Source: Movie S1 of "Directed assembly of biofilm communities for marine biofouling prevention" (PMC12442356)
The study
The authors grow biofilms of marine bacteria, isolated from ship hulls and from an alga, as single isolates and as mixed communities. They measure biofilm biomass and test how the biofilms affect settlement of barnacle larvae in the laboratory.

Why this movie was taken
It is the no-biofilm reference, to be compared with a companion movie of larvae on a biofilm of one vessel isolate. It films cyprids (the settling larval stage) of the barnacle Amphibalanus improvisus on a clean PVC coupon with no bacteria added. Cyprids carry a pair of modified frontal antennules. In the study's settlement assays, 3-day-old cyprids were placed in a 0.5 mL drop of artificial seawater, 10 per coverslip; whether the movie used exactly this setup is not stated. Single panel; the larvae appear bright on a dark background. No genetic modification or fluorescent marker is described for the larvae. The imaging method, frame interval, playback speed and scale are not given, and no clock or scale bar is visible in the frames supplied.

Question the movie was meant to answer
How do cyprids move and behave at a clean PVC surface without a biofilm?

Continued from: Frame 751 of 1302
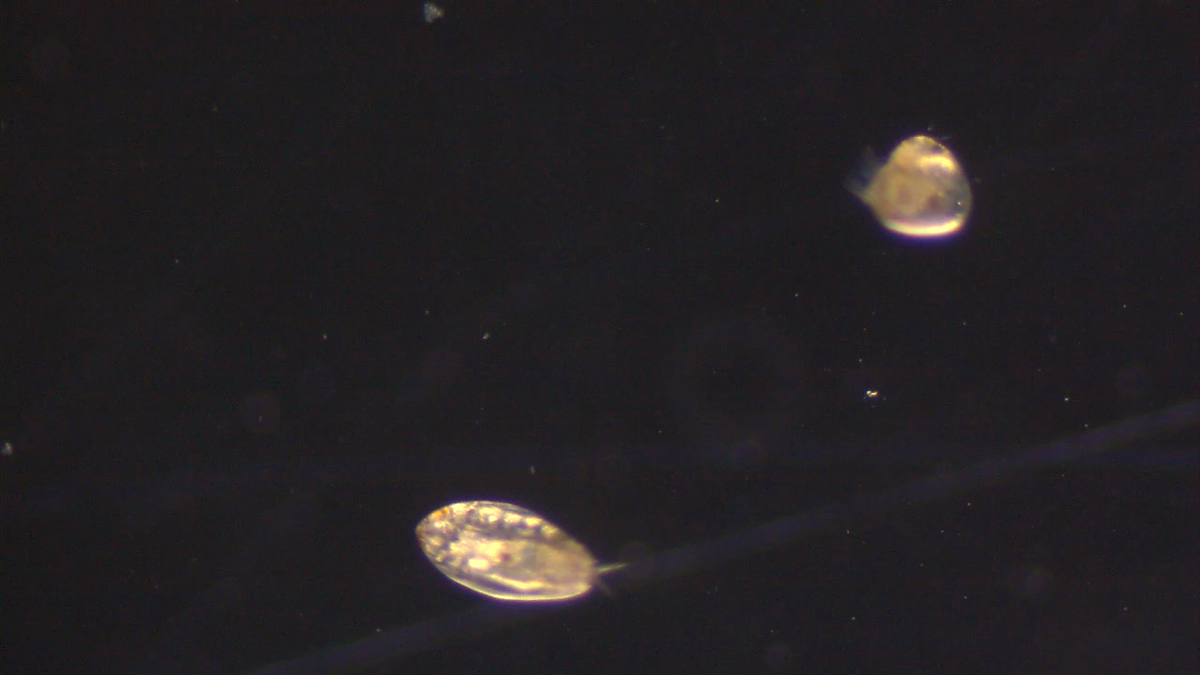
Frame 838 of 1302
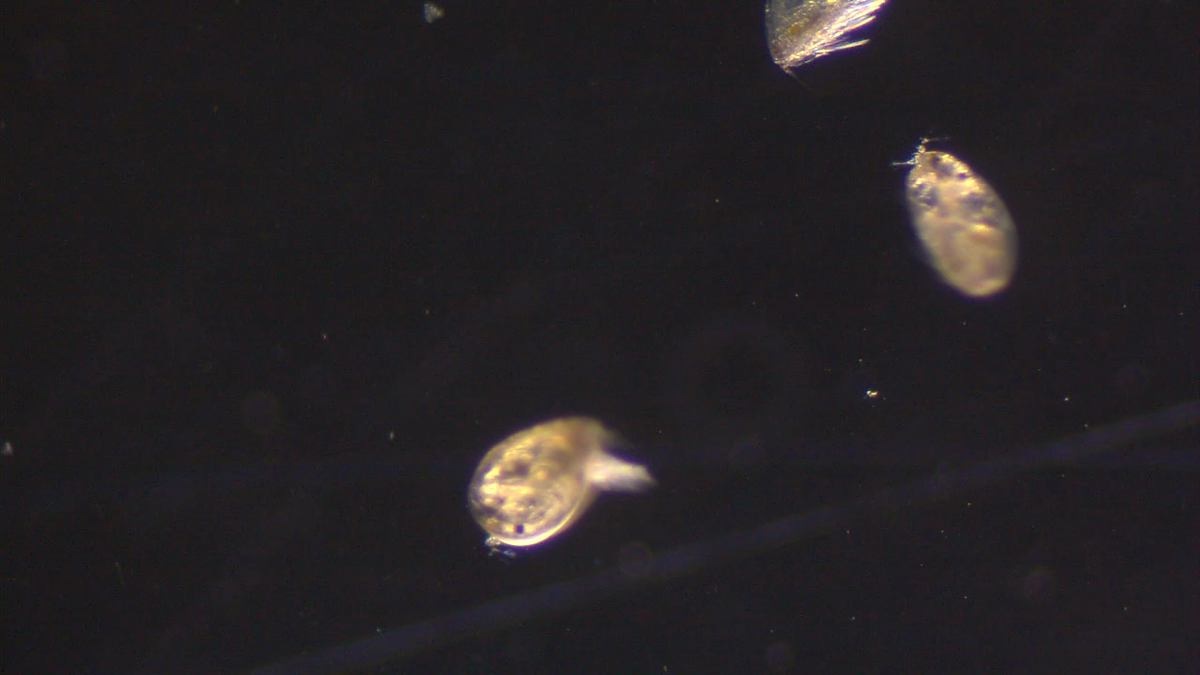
The searching cyprid settles into one of its longer holds, then lets go, still without committing. It turns and puts its antennules out again; the tips then stay nearly still through four samples while the rear swings and the body rolls, and limb tips, probably thoracic setae, emerge along its underside. This again fits a disc gripping the plastic reversibly. By the end the tips are about half a body length away, so that contact has broken, and the body is foreshortened with a blurred setal brush behind: the thoracic limbs are probably beating as it pitches.

The third larva, motionless until the last sample, drops into a full spindle with splayed antennules close to where fine appendages showed before. It had probably been tipped up on its antennules, which confirms tilt rather than metamorphosis.

Another cyprid, possibly the earlier neighbour, enters and turns, then stays put with its setae spread. Since it does not travel, that spread alone is not evidence of swimming.

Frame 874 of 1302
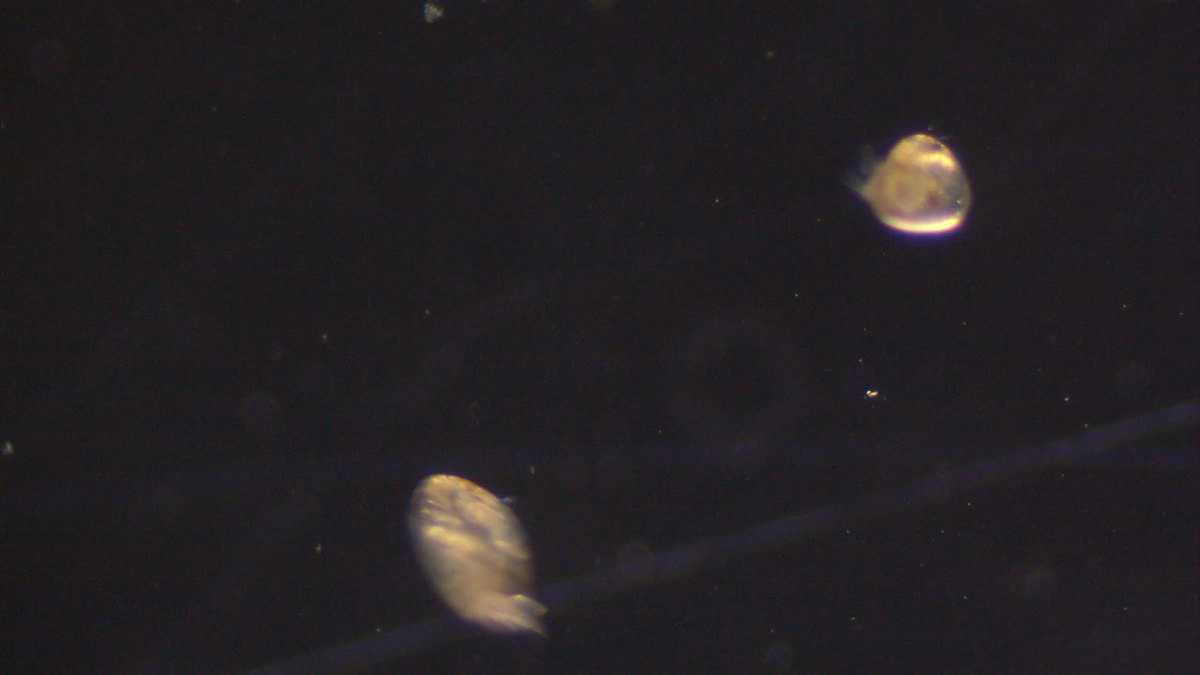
The searching cyprid moves its hold once, then stays anchored while its body keeps swinging. At first its antennule tips barely move as the body pitches and the setal brush blurs, so the thoracic limbs are probably beating against a gripped disc. The tips then shift by roughly a third of a body length as the larva turns sharply, so that contact was released. At the new place they stay within a small area for the rest of the interval, while the body swings from side to side and finally blurs with setae at the rear. This pivoting probably lets the larva test one patch from several directions without cementing.

The third larva tips up again, partly lowers, and tips back up, its head end nearly fixed, which strengthens the reading that it is pivoting on its antennules. The cyprid with spread setae disappears while the particles stay put, so it left under its own power, probably by a thoracic-limb stroke.

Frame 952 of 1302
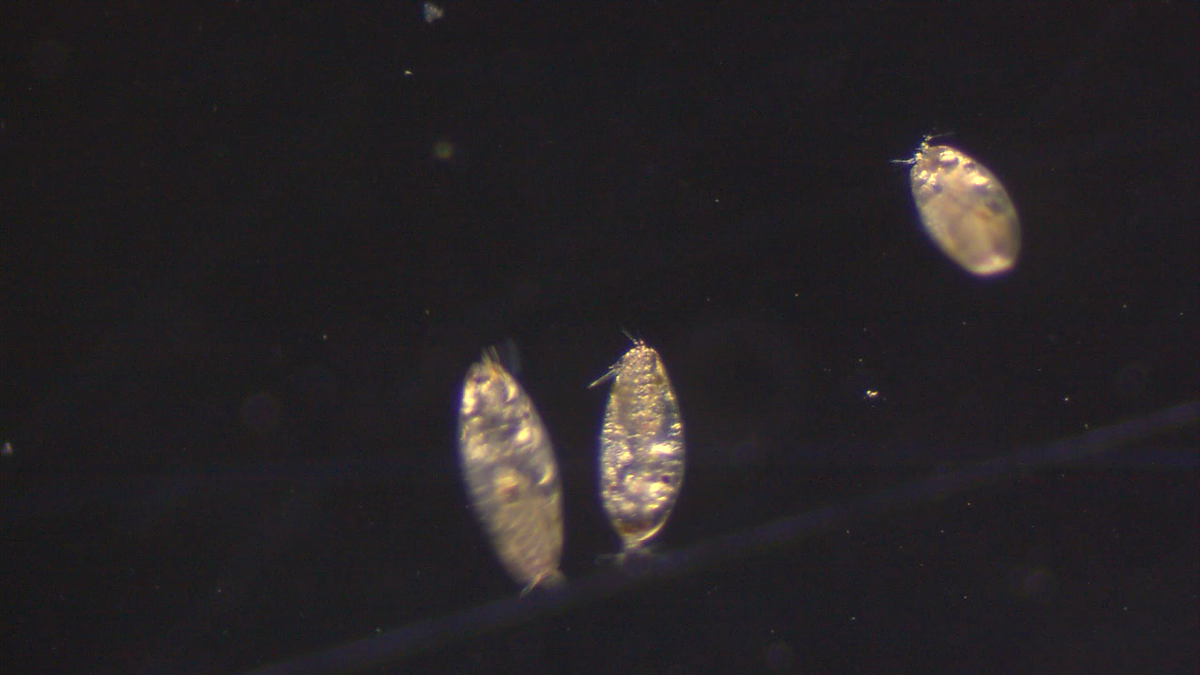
The cyprids keep exploring, and they now meet one another without any of them settling. The searching larva regains its hold: it comes level with antennules extended, and the tips then stay within a small area while its body rocks, again fitting a gripping disc. At the end it pitches as another cyprid passes and its head moves up to that spot with the antennules drawn in, so it has either pulled itself forward on them or let go.

A visitor swims in, pauses, then lunges with its setae spread until its head end meets that of the third larva. It stays there briefly and swims off. The third larva lowers during the encounter, but it also does so alone, so this need not be a response. Its antennule tips show at the same place just after the visitor leaves as they did before, so its hold probably survived the contact. While tipped, its tuft changes from a fan to a narrow blade, which strengthens the case for thoracic limbs.

A cyprid, possibly the same visitor, next swims head-first in two bursts, about one and a half body lengths in all, its limb setae splayed to both sides, with a pause between. It stops beside the searcher facing the opposite way. In other barnacle studies, adhesive footprints attract cyprids; none can be seen here.

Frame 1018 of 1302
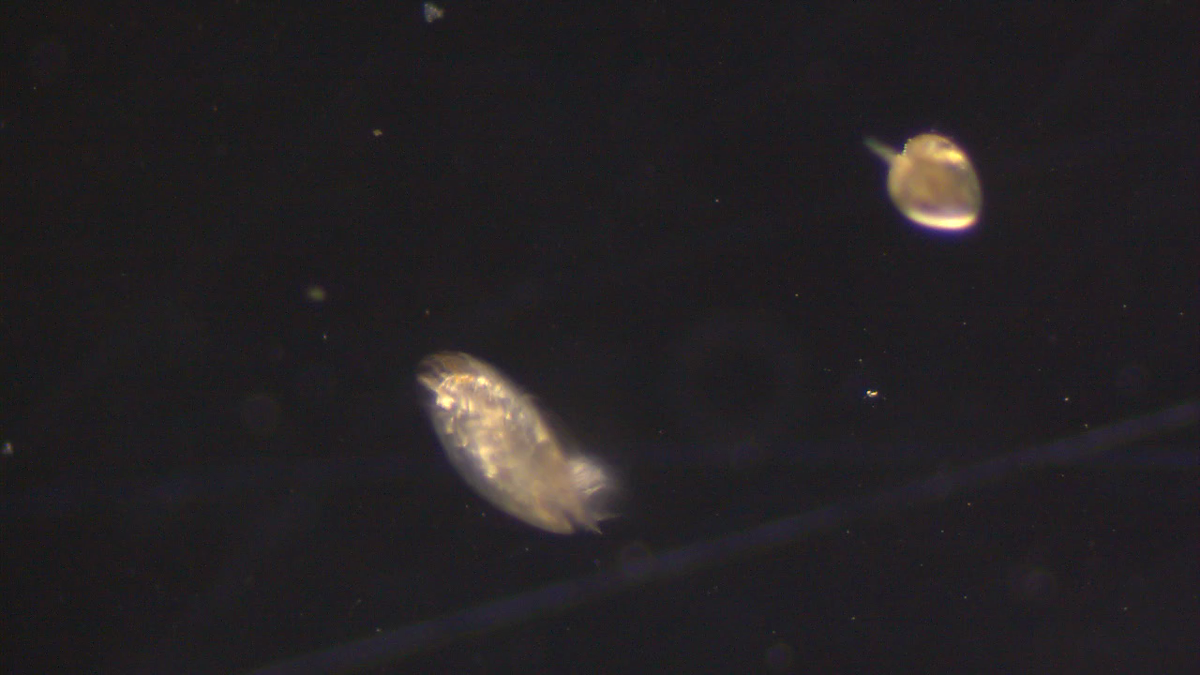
The meeting breaks up quickly, and the searching cyprid goes back to exploring. Its visitor pauses beside it only briefly, then swims on head-first in another burst with limb setae splayed and leaves view; the searcher stays, so its identity is clear. It advances about a third of a body length with antennules out, then drops back blurred and tipped up, turns and reaches again. Its tips first shift along with the body, so this looks like repeated touching or short steps more than one firm hold. Banding in its rear third is probably the segmented thorax, whose setae finally fan out in a blur as the limbs beat, with little travel yet.

The third larva tips up again and stays in place while its tuft spreads, narrows, disappears and returns, strengthening the case for thoracic limbs. Small particles nearby drift steadily, so its fixed position favours an antennular grip, although they may lie at another depth.

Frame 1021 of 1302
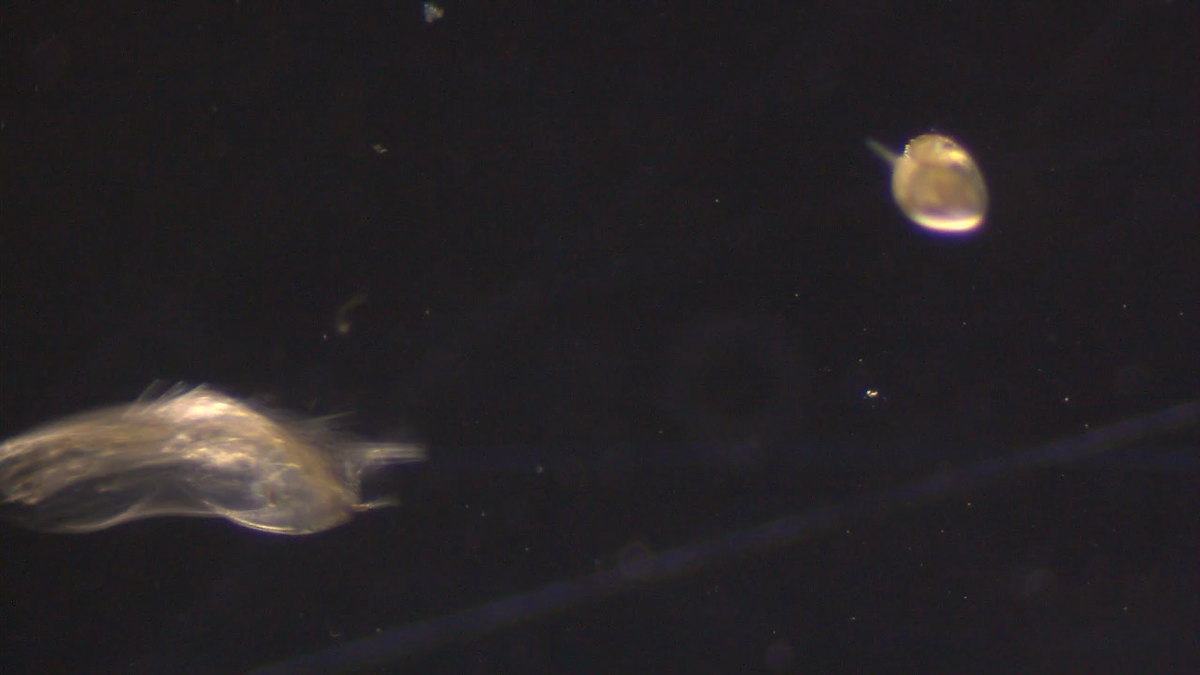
The cyprid switches from surface exploration to swimming, the clearest burst so far. Within three frames it leaves its spot, turns and shoots head-first by roughly one to one and a half body lengths, so fast that its body smears along a curved path. The third larva and most specks stay put, so the view did not shift. The setae that fanned out just before now trail behind in narrow bundles alongside a finer projection, probably a caudal ramus. This fits thoracic limbs swept back at the end of a power stroke, although single strokes cannot be resolved.

The water responds too: a soft-focus particle near its former head position is displaced and draws a curved streak while specks beside it stay still, probably carried by the swirl the larva leaves behind. Antennular walking would not readily explain this speed or flow. Any hold on that patch has therefore been released without permanent attachment; what prompted departure is unknown.

The third larva stays tipped up, its tuft held as a narrow blade.

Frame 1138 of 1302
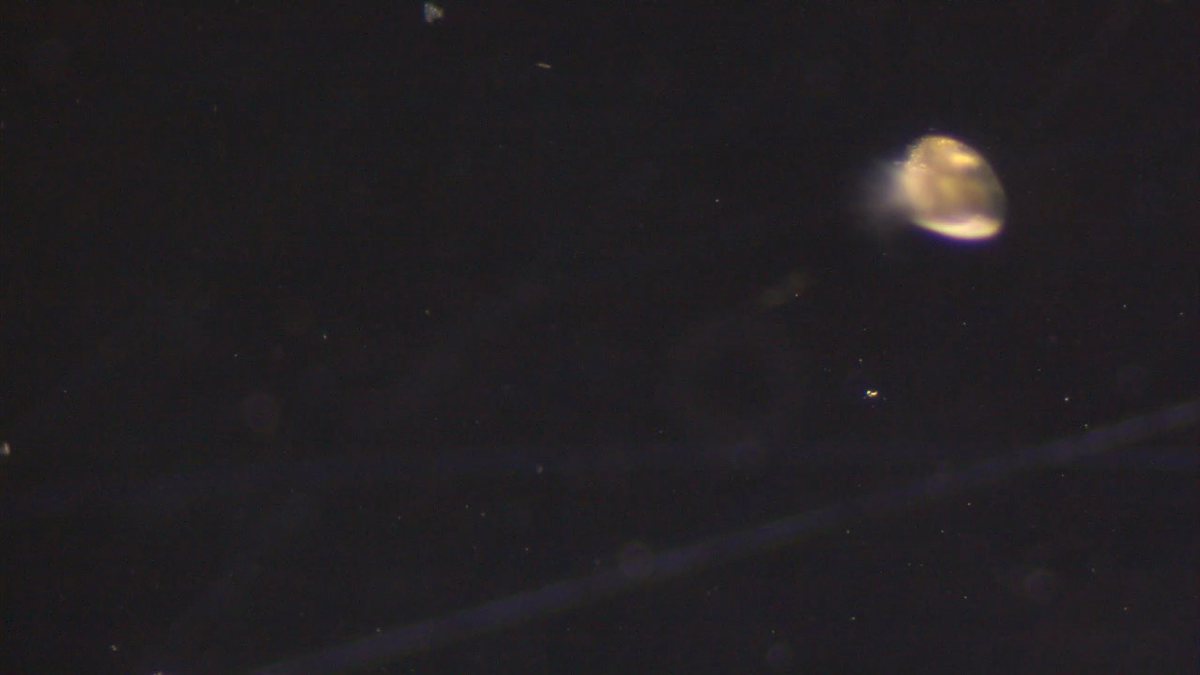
The swimmer is not recognisably seen again in this interval, so the patch it searched for so long is left empty: on this bare plastic, long probing ended in departure, not attachment. Adhesive footprints from its antennules, if any remain, would not show up here. The edge of a cyprid shows briefly at the margin just before the end, but its identity is unknown.

The third larva stays tipped up and almost motionless through most of the interval, its setal tuft shifting between a small fan and a narrow blade. In the last sample the tuft becomes a wide haze and the body rocks slightly away from it, while specks nearby stay sharp. This is strong evidence that the thoracic limbs are beating rapidly. The body recoils but does not travel, so an antennular disc probably still holds it, although this could be the start of a take-off.

The water fits this. The particle stirred by the swimmer had been drifting the other way before the take-off. It is now carried nearly two body lengths toward this larva and slows to almost a stop, as a fading wake would do. As the limbs beat, it smears into a streak, probably in the flow they drive.

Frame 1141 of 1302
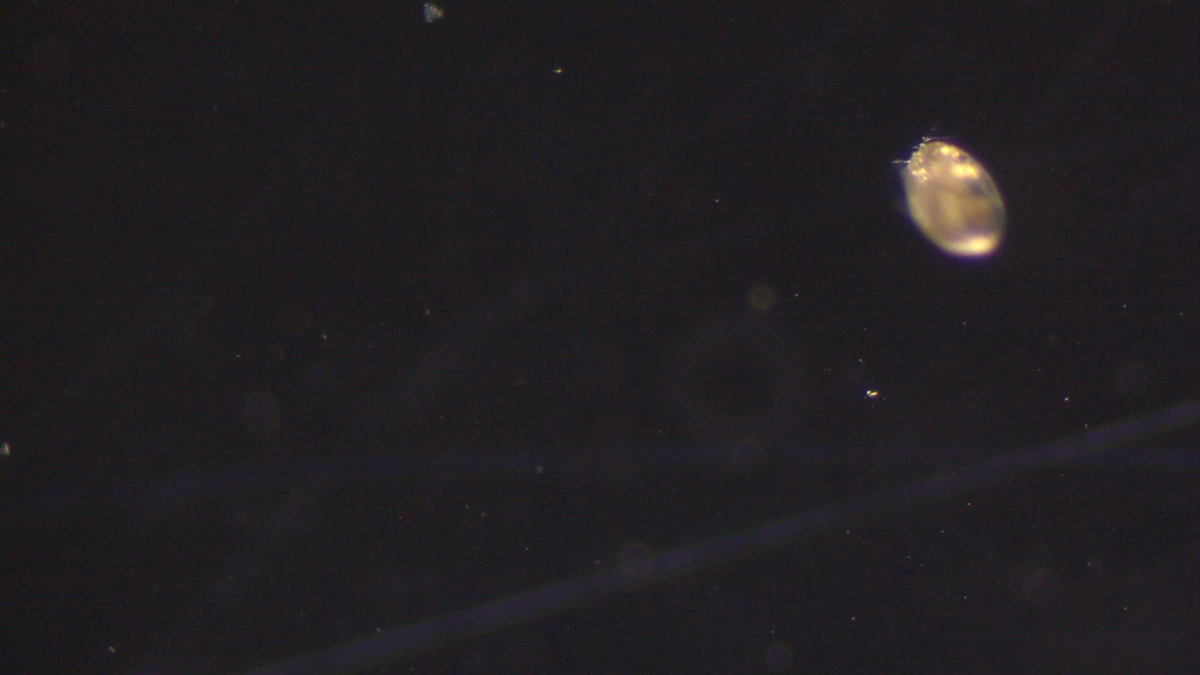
The third larva ends its limb-beat burst almost at once and stays put, so the kick was not a take-off. The setal haze is gone, which means the thoracic limbs have probably folded back under the carapace. The body swings round and its outline lengthens toward the full spindle, as if the larva is partly lowering from its tipped posture.

Through this swing, two fine tips at the head end, probably the antennules, stay almost exactly where they were. This is some of the strongest evidence so far that both attachment discs are gripping: the limbs can throw the body about, but the hold is not broken. Adhesive itself is not visible, and a grip that survives a kick need not be permanent cement.

The soft-focus particle has sharpened from a streak to a round spot at the streak's end farther from the larva. The beat therefore probably pushed water outward, away from the larva, and this flow faded quickly once the limbs stopped.

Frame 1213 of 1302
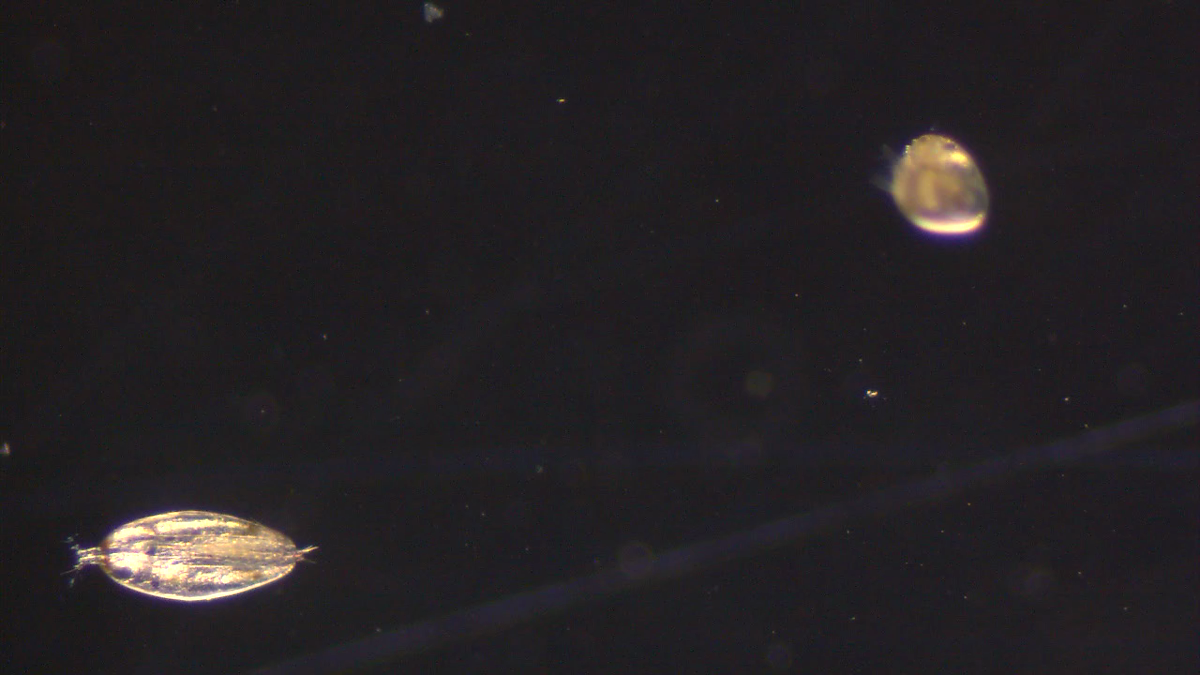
A cyprid arrives and repeats the pause-probe-depart sequence, while the third larva keeps its place. The newcomer, possibly the earlier swimmer, reaches out with its antennules splayed. Their tips and its head hold nearly still for several samples, so it is probably gripping or touching the plastic. It then moves on in two quick hops of a little over half a body length each, antennules still leading. At the end of the second, a streaked brush of setae trails from its tail, probably thoracic limbs completing a swimming stroke. Moments later the brush has gone and only a slim fork is left, probably the caudal rami, so the limbs have likely folded. Swimming strokes in the related Amphibalanus amphitrite also come as separate bursts with pauses between (PMC13561081). Its symmetrical, banded outline suggests a dorsal or ventral view.

The third larva briefly lies lowered, its two fine antennule tips sharp and still, then tips up again around that nearly fixed head end and stays almost motionless. Each time it has lowered, those tips have appeared at the same place, which fits a lasting antennular hold. Neither larva has visibly metamorphosed.

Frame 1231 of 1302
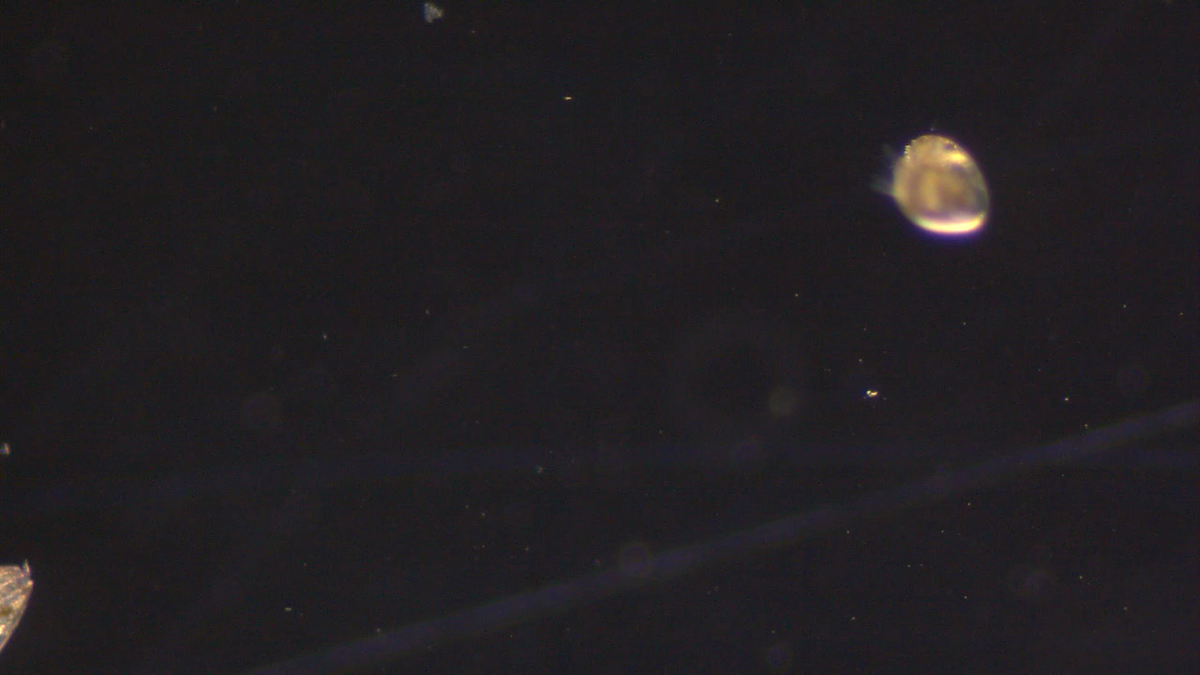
The visiting cyprid leaves in a stop-and-go sequence, with no sign of settling. It advances head-first by about half a body length while turning, pauses, moves on about a third, pauses again, then goes forward while turning further the same way, until only its tail remains in view. Each move is abrupt and complete within a few frames. With the second, a speck behind the larva draws a streak and ends up about half a body length farther back, and it shifts back again with the last move. Water thrown backward like this fits short thoracic-limb strokes better than antennular walking. In other barnacle cyprids, walking also alternates steps and pauses, but its steps are more regular, near 0.85 of a body length (PMC5378130). The limbs themselves are folded in the sharp samples, which show only the tail fork, and the head leaves view after the first move, so stepping between strokes cannot be excluded.

The third larva stays tipped up and motionless, its tuft spread but not hazy, so its thoracic limbs are probably not beating vigorously. A nearby soft-focus particle drifts slowly without streaking, consistent with quiet water there. The larva's fixed position fits a continuing antennular hold, but stillness alone does not mean permanent cement.

